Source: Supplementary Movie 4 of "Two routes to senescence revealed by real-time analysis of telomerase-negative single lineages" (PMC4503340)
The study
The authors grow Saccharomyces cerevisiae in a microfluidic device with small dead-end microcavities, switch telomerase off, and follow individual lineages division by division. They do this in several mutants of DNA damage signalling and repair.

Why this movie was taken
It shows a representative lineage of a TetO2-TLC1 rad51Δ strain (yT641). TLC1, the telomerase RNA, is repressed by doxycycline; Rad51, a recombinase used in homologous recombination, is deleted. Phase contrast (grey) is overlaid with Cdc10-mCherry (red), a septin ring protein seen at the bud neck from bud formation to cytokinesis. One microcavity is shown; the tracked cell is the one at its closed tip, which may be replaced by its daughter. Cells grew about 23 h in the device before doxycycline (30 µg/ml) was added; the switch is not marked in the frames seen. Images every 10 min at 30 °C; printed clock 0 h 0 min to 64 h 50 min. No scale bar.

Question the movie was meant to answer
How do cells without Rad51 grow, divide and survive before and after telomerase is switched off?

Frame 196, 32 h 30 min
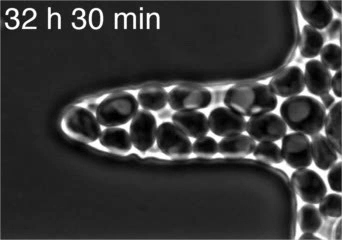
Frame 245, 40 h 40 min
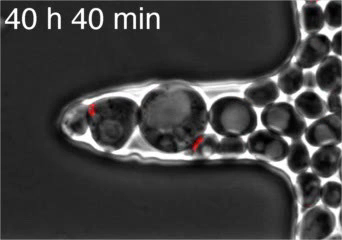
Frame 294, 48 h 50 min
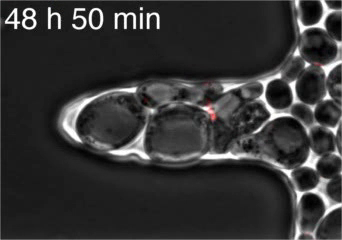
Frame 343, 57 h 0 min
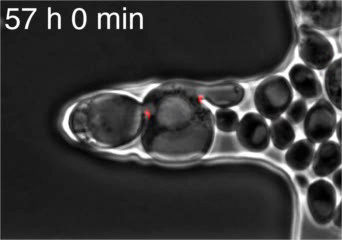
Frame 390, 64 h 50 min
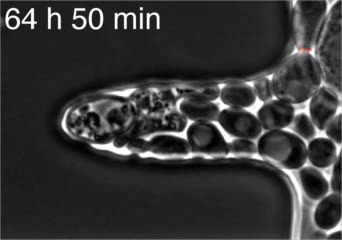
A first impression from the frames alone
A septin-marked neck stretches wider than an ordinary cell, then stops widening, with no cytokinesis. Seen: two Cdc10 spots at the two notches of the mother-bud waist move apart about threefold from 50 h 50 min to 57 h. On the contact sheets their spacing then barely changes through 62 h 50 min, although the bud still changes shape. By then it exceeds the width of a compact neighbour. A pale vacuole-like compartment crosses the waist from 52 h 30 min. Established: septins normally hold a neck of fairly constant, narrow width until cytokinesis. Inference: during a very long arrest the collar yields to turgor or wall growth, turning mother and bud into one chamber too wide for the division machinery to close. That would make the arrest irreversible for a mechanical reason, whatever happens to the DNA. The plateau suggests a limit set by septin supply or cavity width.

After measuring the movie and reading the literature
A yeast neck that opened until it vanished
In one dying yeast cell that could not divide, the narrow neck between mother and bud, marked at its edges by a septin protein, opened about 2.5 to 3.5 times as the bud grew, until the two looked like one chamber, and stopped opening when the cell stopped growing.

What cannot be tested comes first: this is one neck in one cell, seen in two dimensions, without a membrane marker. Whether mother and bud truly share cytoplasm, whether the septin is one ring, and why the neck opens are inferences.

What is seen is clear. A daughter lying flat against the cavity wall forms a broad Cdc10 patch near frame 297 and buds into the gap behind the tip cell. Two spots at the notches of the waist then part from 17.5 px at frame 306 to 54.5 px at 343 and 58.9 px at 362-366, with negligible drift. Measured by outer extent, which is fairer to other necks, the change is from 27.6 to 69.5 px, or 2.5-fold. A vacuole fills the waist as an hourglass at 315-318, no septum line appears, and the cell collapses at frame 383 without a visible division. The right spot almost disappears near frame 328 and returns, so one continuous ring is well supported only for the first part.

The first reader's mechanism is only partly supported. The widening slows and stops together with body growth, around frames 366-372. From frame 316 the two scale with a slope of about 1 and their short-term changes correlate at 0.73. Before that the bud outgrew the neck, as buds normally do, so the match is not exact throughout. The simplest reading is that the neck wall kept growing with the bud. Opening doubled in speed around the collapse of a neighbouring giant, which may have helped but came after opening began. Nothing shows that width made the arrest irreversible: opening began early in the cycle, and 2 neighbouring giants died without it.

For comparison, an earlier neck of this lineage widened 1.2-fold over 4.5 h (frames 245-272). The middle giant's ring shows no widening but is a noisy control. In 0 of 2 other fluorescent movies does a neck open into one chamber, though some lengthen modestly.

The source paper does not report this in the text searched, its six figures or the supplement pages viewed. The nearest paper, PMC7289848, already reports a slight widening of septin rings during the cycle and a dependence on cell volume throughout their presence. This is therefore an extreme case of a known tendency; the loss of the waist in a cell without a reported septin mutation is the part I did not find in print.

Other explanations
1. Two separate rings or new septin patches at two necks. For: the right spot nearly vanishes at 326-329 and ends at the base of the right-hand snout; the left ends at the tip-cell contact. Against: at 303-326 both flank one waist and move smoothly. Under 5% early, about 20% late.
2. A fixed ring changing tilt or focus. Against: the long axis of a projected circle is its diameter, and the phase notches part too. Under 5%.
3. Overlapping outlines or a membrane across the waist. For: no membrane marker. Against: hourglass vacuole and no septum line, while cell-cell contacts show double lines. About 15%.
4. Plateau set by septin supply or cavity width. Against: right-hand septin signal rises during slowing, the neck lies mainly along the cavity, and body growth stops together with it. About 15%.
5. An effect of rad51 deletion or of telomerase loss. Untested: one rad51 movie; an earlier neck in the same lineage stayed narrow.

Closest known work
PMC7289848 (opened by passages) is nearest. It reports a slight increase of septin ring diameter during the cell cycle, a diameter that rises with cell volume throughout the ring's presence, and wider rings after G1 arrest and in old mothers. Same: rings are not fixed and widen with growth. Different: increases are slight and the neck remains a neck. What is left as new here: a 2.3-3.4x opening in one cell, loss of the waist, and no division.
PMC12623784 (opened by passages): how ring size is set at formation, with larger rings in bni1 deletion; no such opening in the passages read.
PMC13557712 (opened): my neck-widening terms returned nothing relevant. From memory, mutants with disorganised septins have wide necks; untested lead.
PMC12591035, PMC8656427, PMC11035697, PMC6386581: abstracts only; collar architecture, ring splitting, and dysfunction of overgrown cells.

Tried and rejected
Drift and tilt rejected as causes. Automatic search for long red bands in all movies: the longest others are smears in degenerating cells or short-lived patches. Irreversibility through width, and supply or cavity limits, not supported. My own first statement that neck/body ratio is constant at 0.6-0.75 was narrowed after a check: it varies, and falls early. My statement that the middle giant's ring stayed at 26-28 px was also weakened: in a check it reads 27.6-29.1 px in 7 of 14 frames but 18.7-22.5 in the others, where the band breaks into pieces, so it shows no widening but is a noisy control. The earlier tip-cell neck rises steadily from 16.3 to 20.0 px over frames 245-272, a 1.2x widening that goes against a perfectly fixed neck. The novelty grade was lowered after a check.

